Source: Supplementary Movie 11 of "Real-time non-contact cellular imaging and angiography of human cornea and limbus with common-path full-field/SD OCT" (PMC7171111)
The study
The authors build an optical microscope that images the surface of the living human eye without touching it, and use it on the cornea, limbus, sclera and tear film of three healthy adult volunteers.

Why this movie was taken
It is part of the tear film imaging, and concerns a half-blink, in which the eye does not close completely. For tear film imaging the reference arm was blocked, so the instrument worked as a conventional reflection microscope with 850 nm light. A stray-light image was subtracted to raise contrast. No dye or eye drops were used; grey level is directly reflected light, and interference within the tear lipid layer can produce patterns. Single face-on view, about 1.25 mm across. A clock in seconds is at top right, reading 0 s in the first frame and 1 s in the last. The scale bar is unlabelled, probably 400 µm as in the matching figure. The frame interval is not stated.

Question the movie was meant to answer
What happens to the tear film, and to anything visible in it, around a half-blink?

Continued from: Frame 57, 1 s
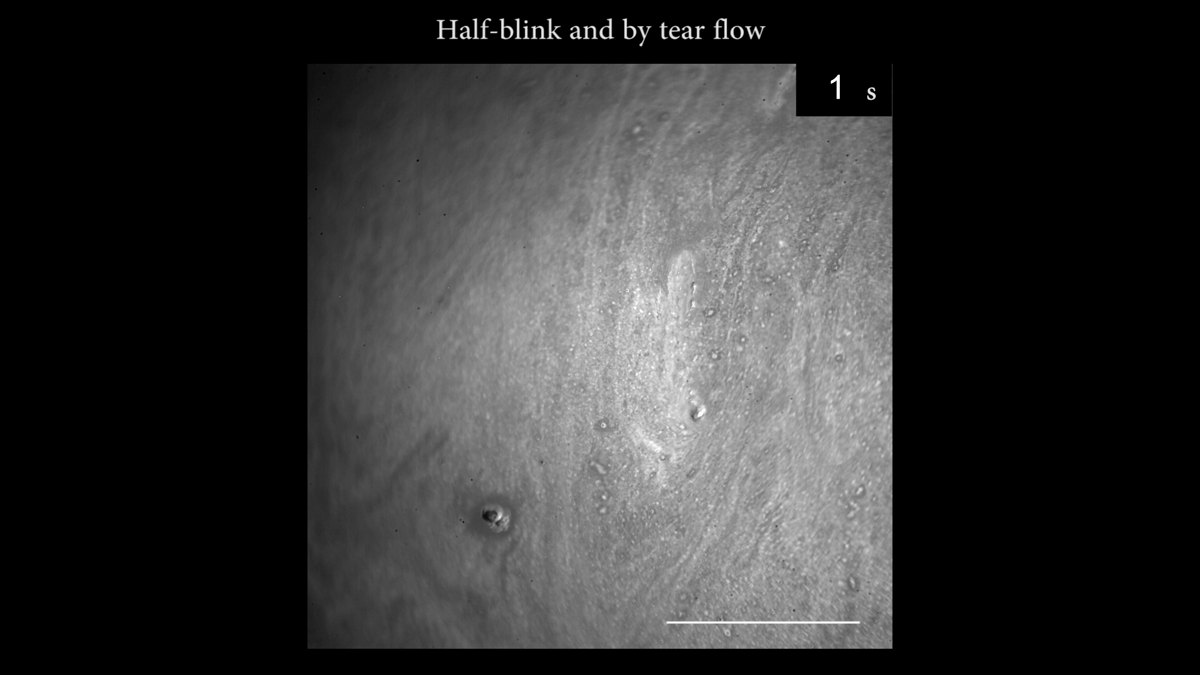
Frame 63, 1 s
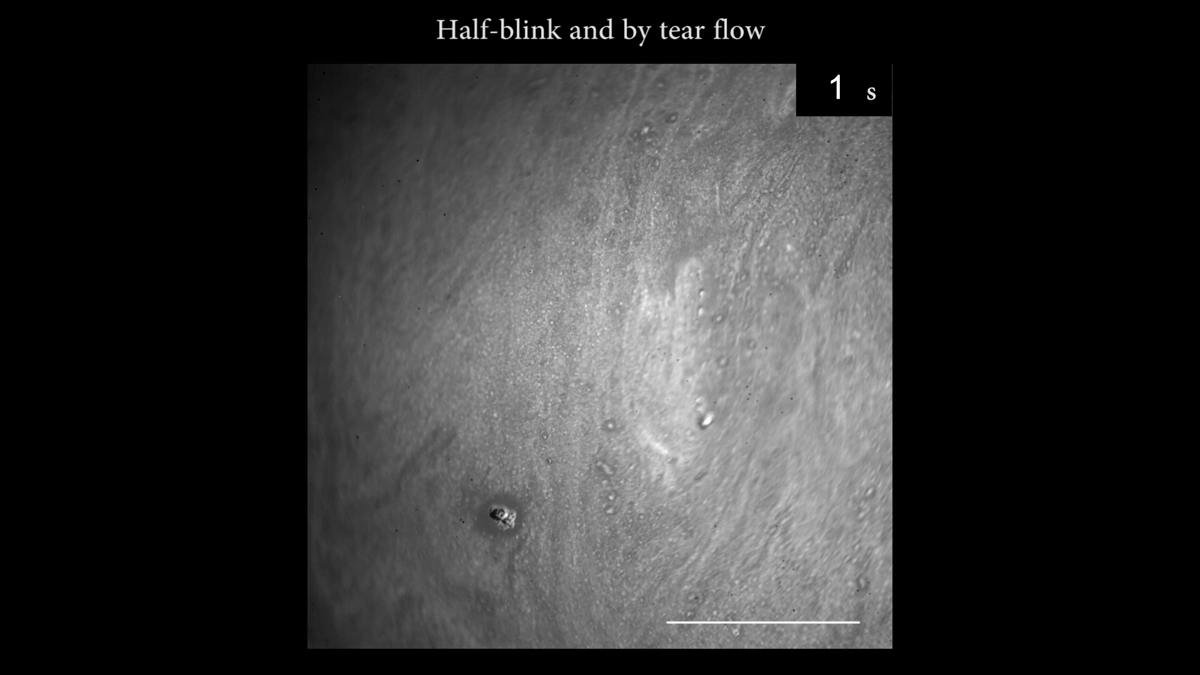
The tear film keeps shearing back over the cornea as the eye makes another small sideways and axial shift. Nearly every trackable feature shares a sideways step of about 15 µm, consistent with the globe moving. On top of that, the rounded body and the pits of the elongated one advance about 15-20 µm along its axis. Droplets just beside them advance about 10-14 µm, while the large particle and the droplets nearest it advance hardly at all. This is a graded shear, strongest in the strip and fading outward, as a cohesive lipid skin tied to its neighbours would give; surface-tension gradients left by the lid could contribute.

Focus has swung back toward the large particle and dim side and away from the far flank, yet the particle's gap to the rounded body closes by about another 10 µm. Closing under both focus directions confirms that this is flow, not a focus effect. The rounded body and pits brighten again, repeating their lens-like behaviour. The film stays continuous, with its debris retained and no lid visible.

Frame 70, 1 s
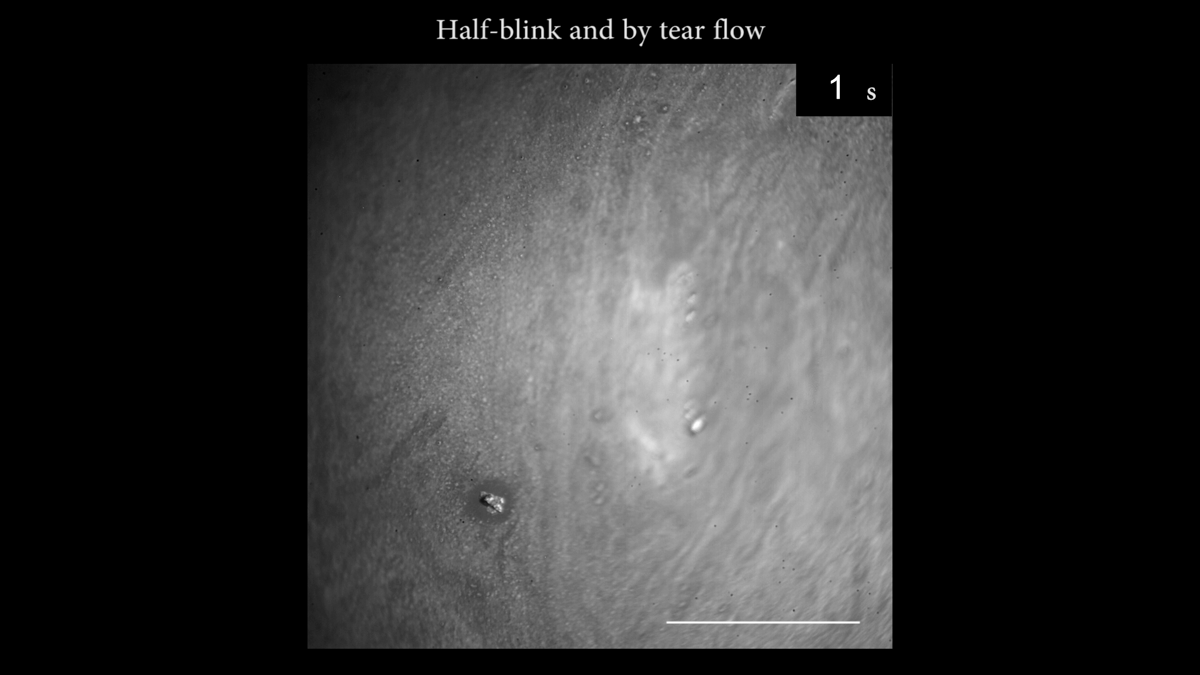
The strip of tear film makes a larger step back toward its starting place while the globe makes another sideways and axial movement. Nearly all trackable features share a sideways shift of about 15-25 µm, as the globe would give. Along the elongated body's axis their motions differ: the large particle moves about 30 µm one way, droplets between it and the two bodies about 20 µm, and a droplet beside the bodies almost none. The bodies themselves move about 10 µm the opposite way. They therefore slip about 40 µm past the particle in this one step, against about 20 µm in each of the previous two, so the return is uneven in time.

Torsion of the eye would also create a gradient, but should shift the top and bottom of the patch sideways by very different amounts, which is not seen. This supports graded shear, with elastic recoil, surface-tension gradients or lingering lid traction as possible drivers. The cornea's focused zone has moved farther toward the dim side, blurring the bodies, so part of this larger step could come from focus. The particle keeps its dark halo, so the film distortion travels with it, and no lid is visible.

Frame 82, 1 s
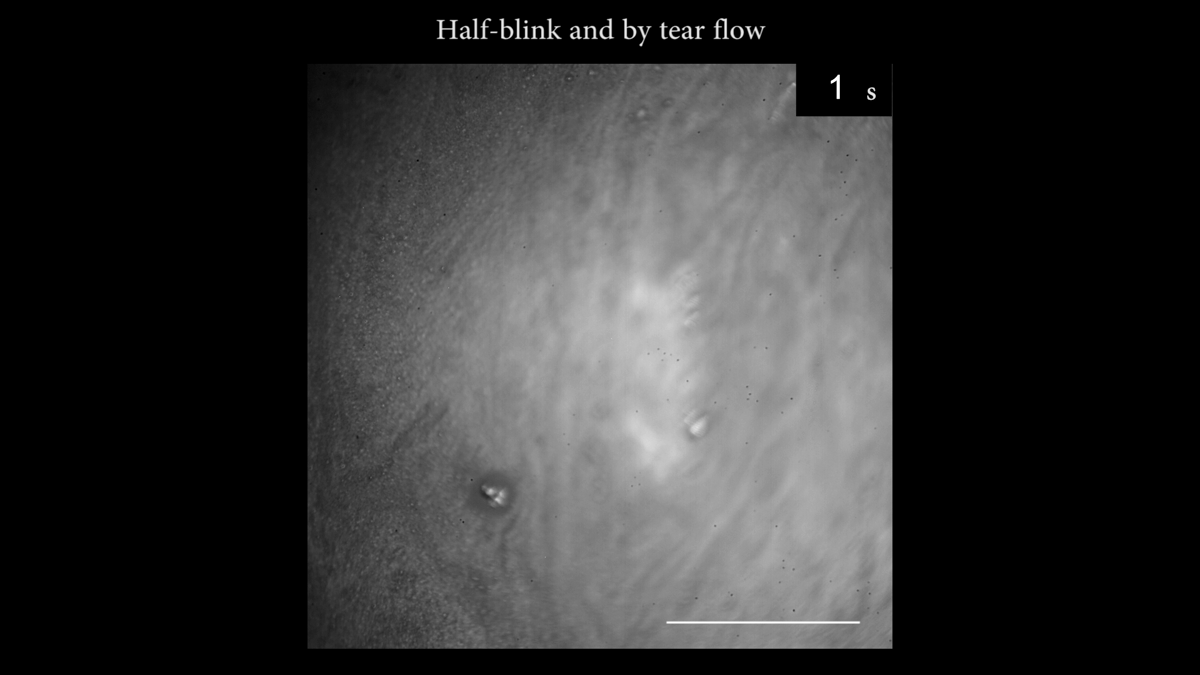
The cornea has shifted along the viewing axis again, while its tear film probably keeps shearing more gently. Sharp grains now lie near the edge of the dim flank, and droplets around the two bodies have almost vanished into blur. Most of this change comes early, and focus then swings slightly back, so it looks like a quick eye movement, not loss of film.

The large particle, the dark streak beside it and a droplet cluster toward the far end all advance roughly 15-20 µm in similar directions, but the rounded body hardly moves. The particle's gap to it therefore closes by another 10 µm or so. Moving the globe alone should not hold one body still, so this fits the bodies' strip of film sliding against its surroundings. The bodies are now strongly defocused, however, which makes this weaker evidence for flow than the earlier closing under opposite focus changes. The particle keeps its halo, and no lid or dry break is visible.

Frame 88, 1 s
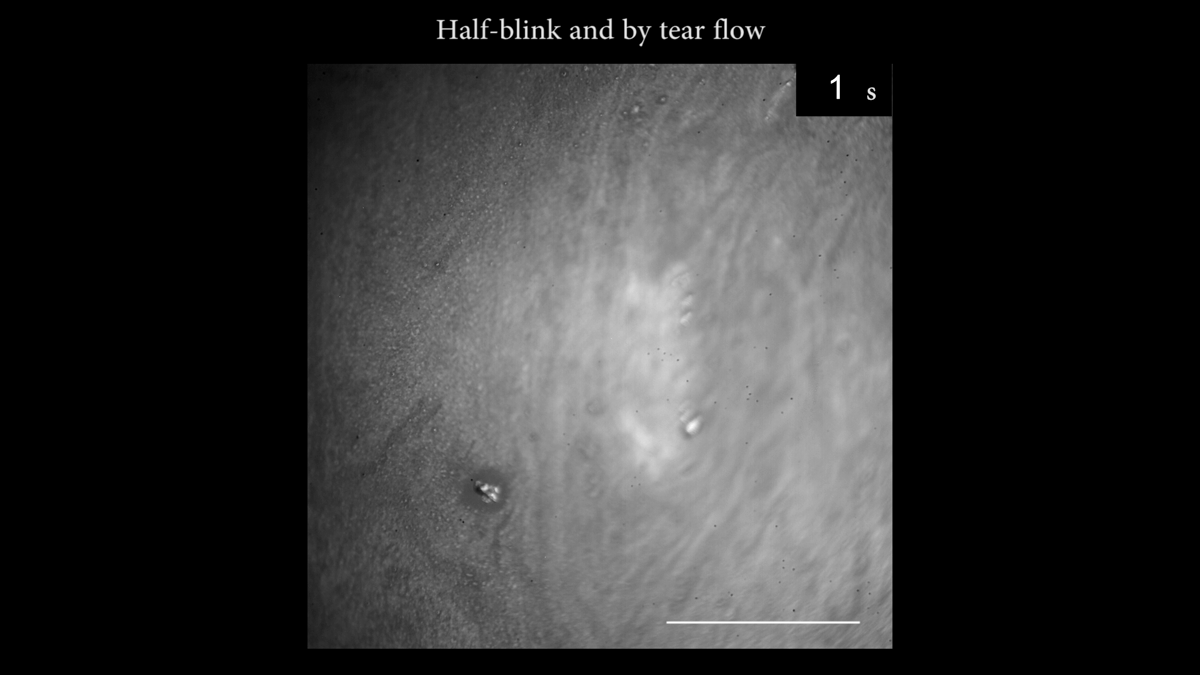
The displaced strip has almost finished its return, while the globe makes another small sideways movement and shifts back along the viewing axis. The large particle, its dark streak, nearby droplets and the far-end cluster all move about 15-18 µm in nearly the same direction. The rounded body and the pits shift about 10-12 µm, sharing the sideways step but lacking most of the 8 µm or so along the elongated body's axis. A weak shear therefore persists, though the particle's gap to the rounded body no longer measurably closes and is back near the 445-450 µm it had before the blur. Flow that dies away as the old arrangement is regained suits an elastic lipid skin relaxing, although evening-out of surface-tension differences could also slow it, and refocusing could mask a few micrometres.

The droplets beside the bodies reappear and grains sharpen nearer the centre, confirming that they had been defocused rather than lost. The large particle, now crisp, shows a dark cleft between bright facets, which suits a solid clump or folded cell fragment more than a lipid droplet. Its halo persists.

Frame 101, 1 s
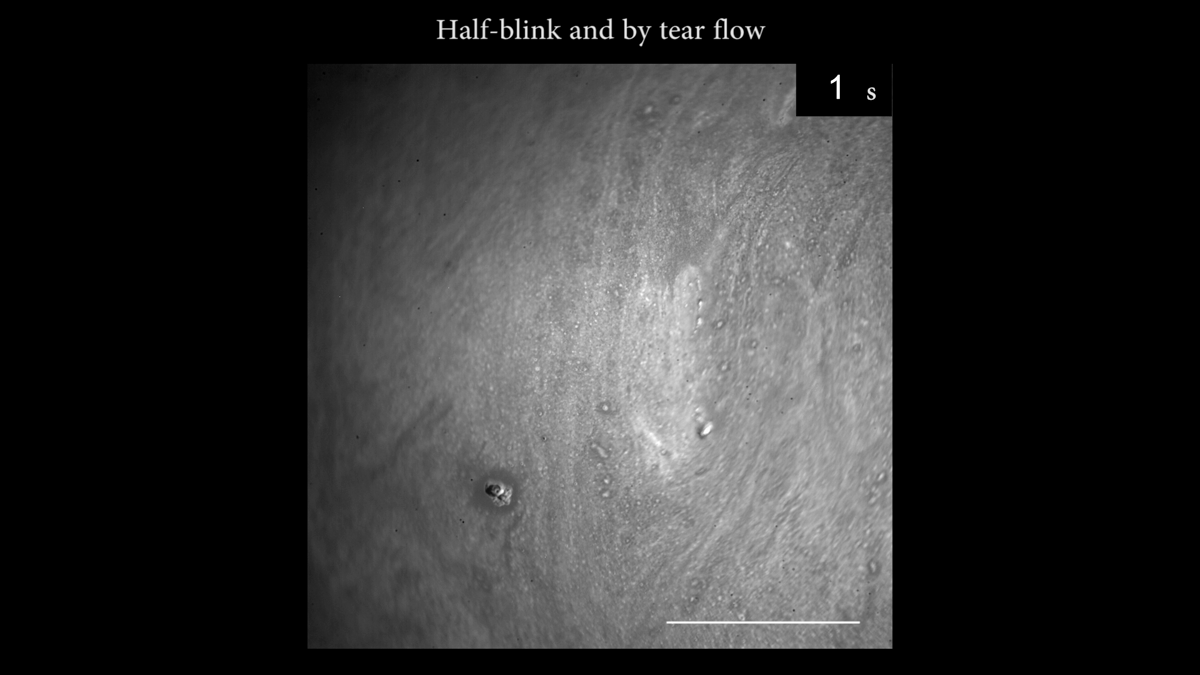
The tear film has come nearly to rest in almost the arrangement it had before the half-blink, while the globe makes a sideways and axial movement, mostly late in the interval. The large particle, dark streak, droplets and both bodies all shift about 20-35 µm in nearly the same direction, and the particle's gap to the rounded body, about 450 µm, matches the first view. The bodies still differ from nearby droplets by only about 4-8 µm along the elongated body's axis, which refocusing could explain. The restoration is not perfect: the dark fleck behind the rounded body sits about 90 µm away, against 60 µm at the start, so some local stretch remains.

As the cornea's central zone returns to focus, the bright haze resolves into grains and lipid streaks, with droplets lined up along curving tracks past the bodies. The same droplets held the same tracks in the first view, so the half-blink did not draw these lines out; they survived it. Refocusing turns the large particle dark-cored and granular, so the cleft I described is weak evidence for a solid clump or cell fragment. The film remains continuous and its debris is retained, with no lid visible.

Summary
The tear film is a thin fluid layer whose meibomian lipid skin slows evaporation and slides over watery tear and epithelial mucins. Early at clock 0 s, the film was continuous and streaked, with droplets, a large haloed particle and a bright rounded body on the droplet-lined margin of a lipid patch. The eye then moved out of focus, probably with the half-blink, although no lid entered view. Between two blurred exposures about 0.1 s apart, a strip along that margin jumped about 180 µm past its neighbours. When focus returned, still at 0 s, the film and debris remained, but the strip lay about 190 µm from its earlier place relative to the large particle. It then slid back, with about 100 µm left near clock 1 s and 10 µm or less at the end.

The first and last images show this was a recovery, not simply continuing shear: the particle-to-rounded-body gap was about 450 µm, about 535 µm when focus returned, and 450 µm at the end. The return mostly slowed, halving in about 0.3 s, with one larger step after 1 s.

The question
The movie answers partly. The film did not break visibly, and its debris was neither cleared nor replaced; the half-blink displaced part of it reversibly. The same bodies, droplets, lipid patch and dark streak appear before and after. Displacement is not a focus effect: at the start of clock 1 s, focus matched the first view while the strip was still about 90-100 µm out of place, and a fleck 60 µm behind the rounded body was then about 130 µm away. That gap ended near 90 µm, so recovery was incomplete locally. Only the peak, seen in blur, is uncertain in size. Fresh images came about every 0.1 s, so the lid stroke and its reach are unseen. The reflection never dimmed, so no exposure caught the lid over this patch. In the study's full-blink movie the field goes dark and the film afterwards streams as long streaks.

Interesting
First, the film seems to remember its pattern. Tear lipid films show measurable elasticity in the laboratory [PMC6678947], so a cohesive, partly elastic lipid skin could explain the recoil. Surface-tension gradients, which drive lipid spreading [PMC13179590], or the returning lid could also contribute. I am confident of the recovery, less of the mechanism. Faster imaging with synchronised lid video, comparing half and full blinks, and film rheology would test it.

Second, displacement was confined: greatest in the strip, fading over about 200 µm toward the far flank, and oppositely directed, with some globe movement included, around the large particle. Lid traction may be uneven, or part of the film may be held by mucus. Confidence in the pattern is high, in the cause low. Droplet tracking with depth-resolved OCT could show which layer slides and which is anchored.

Third, the particle's dark halo travelled with it and survived, while the elongated body's pits reversed contrast with focus. The halo may be a meniscus or lipid-poor zone, and the pits droplets or bubbles; both are tentative. Thickness-resolved interferometry and focal stacks would test these, and sampling with lipid and mucin stains could identify the debris.

